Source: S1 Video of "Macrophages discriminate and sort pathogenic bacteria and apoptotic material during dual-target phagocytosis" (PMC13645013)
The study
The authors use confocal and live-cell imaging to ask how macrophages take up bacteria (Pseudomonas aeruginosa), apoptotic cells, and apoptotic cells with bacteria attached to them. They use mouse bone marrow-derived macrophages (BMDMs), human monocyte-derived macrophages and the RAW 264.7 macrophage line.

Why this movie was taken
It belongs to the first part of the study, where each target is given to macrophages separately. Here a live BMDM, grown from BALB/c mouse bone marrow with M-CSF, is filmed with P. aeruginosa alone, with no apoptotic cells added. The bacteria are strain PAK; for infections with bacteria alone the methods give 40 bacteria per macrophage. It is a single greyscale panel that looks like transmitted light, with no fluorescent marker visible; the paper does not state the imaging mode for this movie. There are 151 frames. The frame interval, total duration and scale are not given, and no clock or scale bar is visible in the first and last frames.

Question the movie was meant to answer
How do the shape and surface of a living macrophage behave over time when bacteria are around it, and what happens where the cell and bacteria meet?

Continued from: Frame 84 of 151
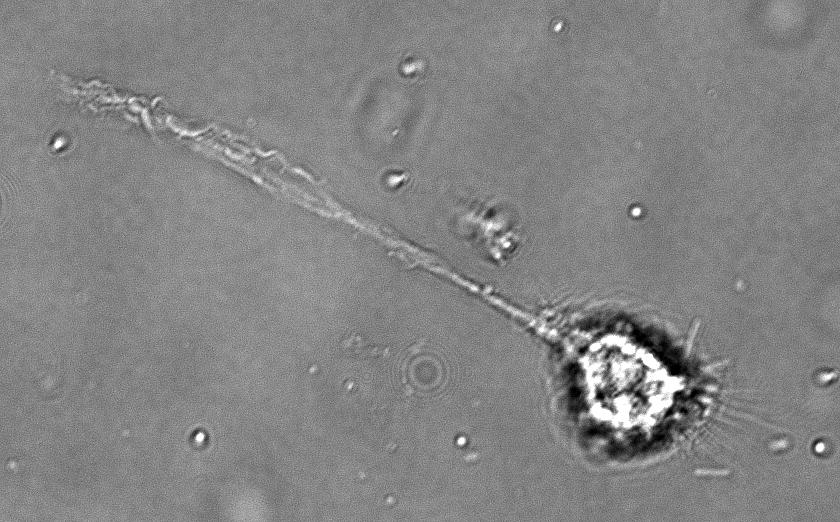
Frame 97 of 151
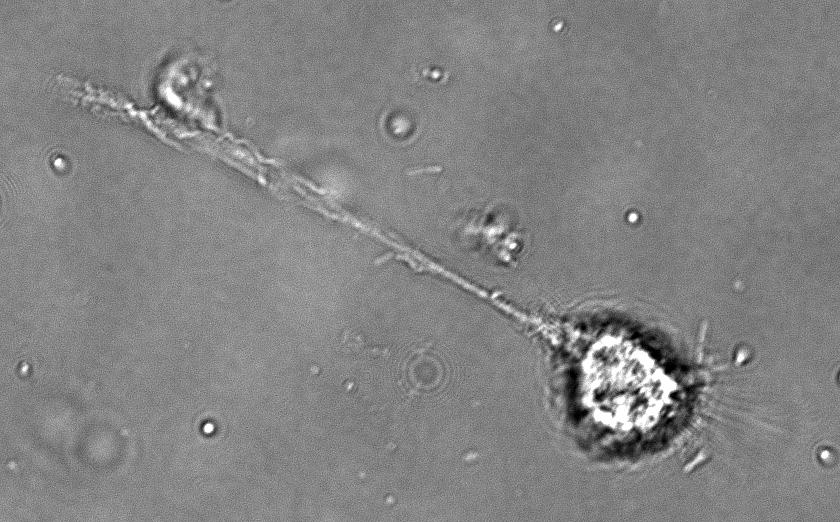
The macrophage keeps two rods standing out from its spiked pole, both probably bacteria held by one end. A dot-like bacterium appears within one frame at the outer end of the lateral rod and stays there, shifting only slightly. The rod was already in place and does not pull it in, so the newcomer may simply be standing on the substrate. The upper rod swings more upright and stays at least as long as a free bacterium, so it is not being engulfed. The long rod below the spikes tilts and swings closer until one end nearly meets the fringe. In other macrophages, filopodia hold *E. coli* for many minutes without moving them, and uptake starts only when a lamellipodium pushes beneath (PMC3791455); no such sheet appears here.

The beaded fringe flattens and the margin recedes slightly, leaving a broad fan of spikes whose outer ends hardly move. That fits spikes anchored at their tips, as retraction fibres are. The lower skirt becomes fainter, probably through local membrane withdrawal.

A granular, rounded body, probably a detached or dying cell, reaches the process tip and then lies farther along it. It is moving, so capture cannot be claimed. A short rod newly lies against mid-shaft, but no phagocytic cup is visible.

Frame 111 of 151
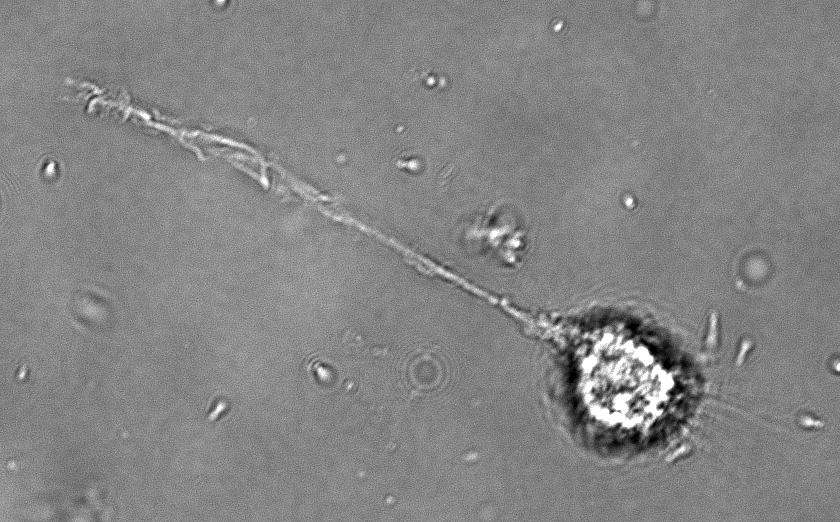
The macrophage draws in its edge at the spiked pole: the pointed corner beneath the projections rounds off and the broad fan thins to a few long spikes. Falling actin-driven protrusion or local contraction could explain this.

The macrophage loses one of the two bacteria it probably held. The lateral rod stays attached for about fifty frames in all, then swings upward in one frame and is gone the next without shortening first. That fits a bacterium letting go, although rapid uptake cannot be excluded. The dot-like bacterium at its outer end remains and tilts into a rod, so it was anchored separately, probably to the substrate. The upper rod keeps its full length, then swings and takes on the tapered look of the tilted bacterium beside it, which makes a bacterium held by one pole much likelier than a spike.

The rod below the spikes ends closer in, against the edge. It may be pulled as the margin withdraws, or may be moving by itself, but no cup forms.

Along the outer process, membrane folds condense into fewer, thicker strands and the tip curls. The granular body and the mid-shaft rod both leave uncaptured.

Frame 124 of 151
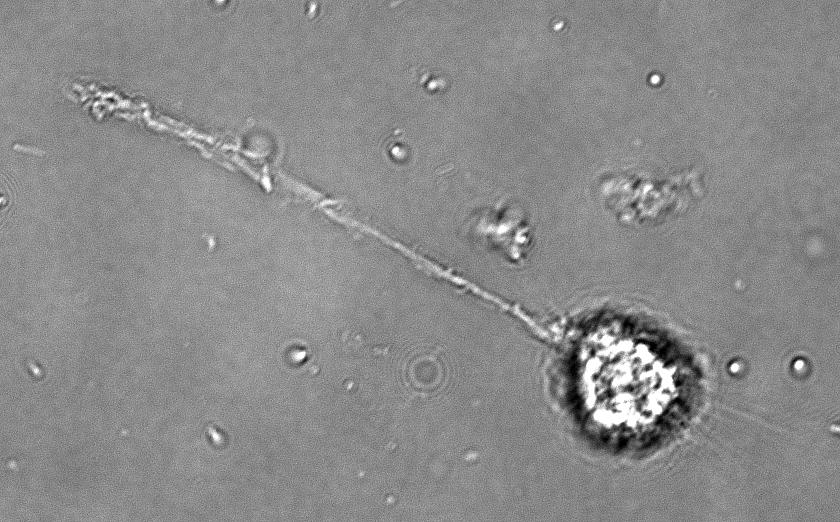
The macrophage withdraws more of its edge while the outline of its body stays about the same. The tapered neck shortens into a compact granular collar, the spiked fan thins to faint long spikes, and a thin, smooth membrane rim emerges around that pole. This fits local contraction and waning protrusion, although the rim could be a new, low lamella. Along the process, the arched fold collapses onto the shaft and the tip curls into tighter loops.

Both bacteria still in contact with this pole are lost abruptly. The upper rod tilts up and is gone by the next frame, after about sixty frames attached. The rod below the spikes turns steeper and lies along the edge at constant length, then vanishes within a single frame with no cup or gradual sinking. Detachment seems likelier than uptake for both, though passage beneath the body cannot be excluded.

The tilted rod beside the upper one's place stands up as a dot and creeps slightly toward the cell; a second bacterium arrives beyond it and also stands up. Neither is touched. A granular, floating clump passes overhead without being held.

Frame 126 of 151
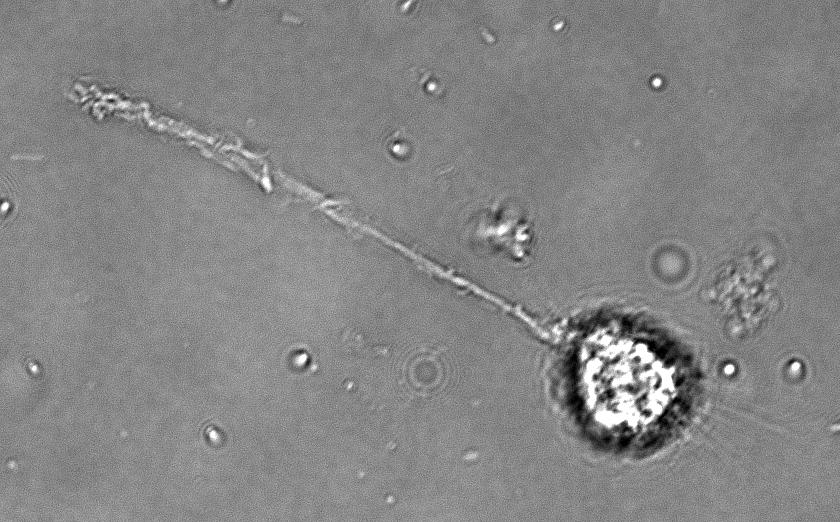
The macrophage stays anchored with its collar, curled process tip and long spikes essentially unchanged, but the smooth rim facing the nearest bacterium fades over these two steps. That suggests a thin, short-lived membrane fold being withdrawn rather than a stable new lamella, though a small focus shift could also dim it.

The upright bacterium opposite this rim creeps slightly closer, mostly in the last step, as its neighbour shifts the same way and tilts. Both probably remain attached by one pole while moving by pili, but slight drift could look the same. A gap still separates the nearer one from the cell, and no protrusion reaches across it, so the macrophage is not visibly pulling it in.

The granular clump turns as it drifts past the upper flank. A blurred, round body, if it is the same one each time, leaves the process and travels the same general way but faster, which fits flow carrying both above the cell. The folds it had overlapped are intact. No capture or uptake is visible.

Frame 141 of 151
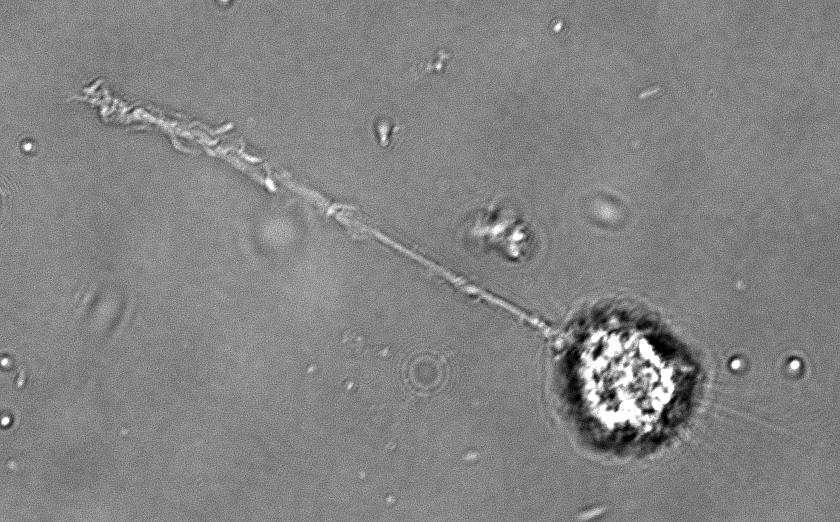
The macrophage rounds up further at its body while its process becomes active again. The granular collar at the neck gradually draws in, leaving a thin shaft with a small bead at its base, probably as local contraction returns membrane to the body. Farther out, the curled tip frays into short spikes and draws back slightly, and the outer shaft regrows small loops, consistent with renewed actin-driven ruffling.

The spiked pole sharpens into a blunt corner facing the nearest bacterium, and granules appear in it. This is probably reshaping rather than pursuit, because the edge barely advances. A thin rim is visible here again, so my reading of simple withdrawal was too strong. The bacterium tilts, stands up, edges closer, then backs away, suggesting it moves independently while held by one pole.

A short rod arrives at the outer shaft within a frame, changes direction over the next two, and then stays fixed by one end. The sudden arrival and swing favour a bacterium binding to the process over a growing fold, but no cup forms at its base. Elsewhere, a standing bacterium tilts and leaves its place. No uptake is visible.

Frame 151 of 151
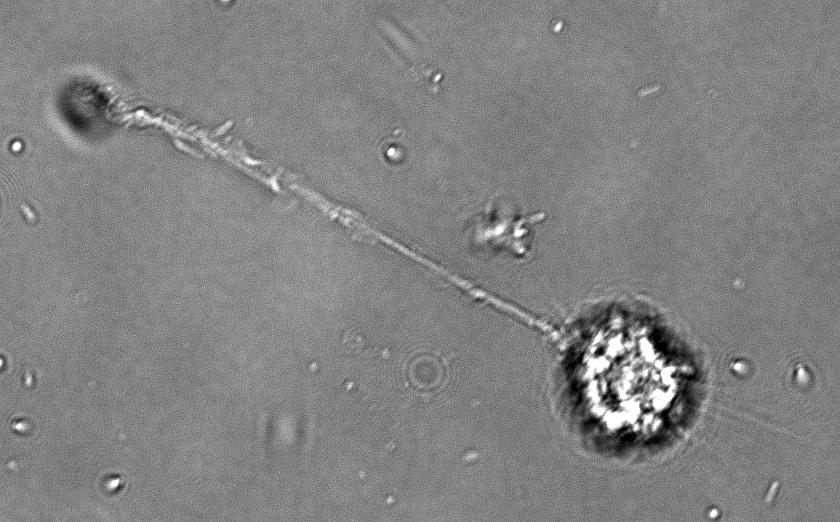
The macrophage ends the movie still anchored, with its body rounded and only modest remodelling. Its blunt corner softens, a thin rim shows around more of the margin, and the bead at the base of the process flattens into the neck, probably through small shifts in contraction and membrane tension. The mid-shaft fold loosens, while the frayed outer process changes little until a dark, blurred body covers its tip in the last frame, too abruptly to be a swelling of the process and probably floating overhead.

The rod-like projection on the outer shaft keeps its length and angle throughout. It is probably a bacterium bound by one end, but if so, engulfment has not visibly begun.

Both bacteria facing the spiked pole tilt without moving toward the cell, and others land, stand or tip over away from it. The nearby clump holds its place, and a rod, perhaps a bacterium, appears at its edge in the last frame only. To the end, the macrophage reworks its surface locally and no uptake is visible, though bacteria passing above or beneath the dense body could be missed.

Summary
The macrophage stays anchored throughout and reworks its surface locally. Actin assembly, contraction and membrane tension probably drive this, but none is labelled. In frame 1 it has a compact body, a process several body lengths long, and a fan of fine spikes at the opposite pole. Through frame 54 the outer process forms loops, then peels into wavy folds, including a mid-shaft loop that lasts many frames. Later these folds straighten, coarsen (67–97) and condense (111–124). The body rounds in two steps: its length-to-width ratio falls from about 1.5 to 1.2 between frames 35 and 75, then to 1.1 between 125 and 151. Both ends draw in as well: the spiked margin recedes by over half a bacterium's length by about frame 110, and the process tip by about one, mostly after frame 70. Two rods, probably bacteria, stay fixed to the spiked pole for 50–60 frames and are then lost. Many other *P. aeruginosa* swim past, tilt, stand on one end or leave. Floating material repeatedly crosses the cell without being held.

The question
The movie answers much of this. The macrophage keeps its long process, remodels its membrane in separate regions, and gradually rounds and withdraws its edges (compare frames 1, 54, 97 and 151). At contacts, bacteria probably bind by one end and remain outside. A lateral rod (50–102) and an upper rod (about 50–112) stand out from the spiked pole. The upper one becomes more exposed as the margin recedes, until it is at least as long as a free bacterium, the opposite of engulfment. Both disappear within a frame or two of swinging, as if released. A third rod lies against the edge and vanishes in one frame (122), and a fourth binds the outer shaft at 135–137 and stays to the end. I saw no phagocytic cup or engulfment. Uptake above or beneath the dense body could be missed, and without a frame interval no rates can be given.

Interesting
1. Binding seems not to be enough for uptake. Other work found that filopodia can hold *E. coli* for many minutes, but a lamellipodium had to push beneath them before they were eaten (PMC3791455). It also found that non-swimming *P. aeruginosa* bind phagocytes yet largely escape ingestion (PMC3174259). The bacteria held here hardly move except when they swing, so they may give too weak a signal. I am fairly sure of the lasting contact, unsure that the rods are bacteria and of the cause. Test: film fluorescent bacteria, swimming and non-swimming, with an F-actin marker.

2. Bacteria switch between flat rod and upright dot in place, and some creep (84, 124–126). Type IV pili or the flagellum may hold one pole, and standing bacteria may be harder to capture. I am fairly sure of the tilting, unsure of the cause. Test: film pilus and flagellum mutants and score capture by orientation.

3. The macrophage's regions seem uncoupled: the body rounds while the outer process ruffles again (124–141), and at the spiked pole the margin recedes while the outer ends of the long spikes stay put. This could mean locally separate actin control, with the spikes acting as adhesive retraction fibres. I am moderately sure of the pattern. Test: image F-actin, myosin and adhesion markers, and inhibit ROCK or Arp2/3.

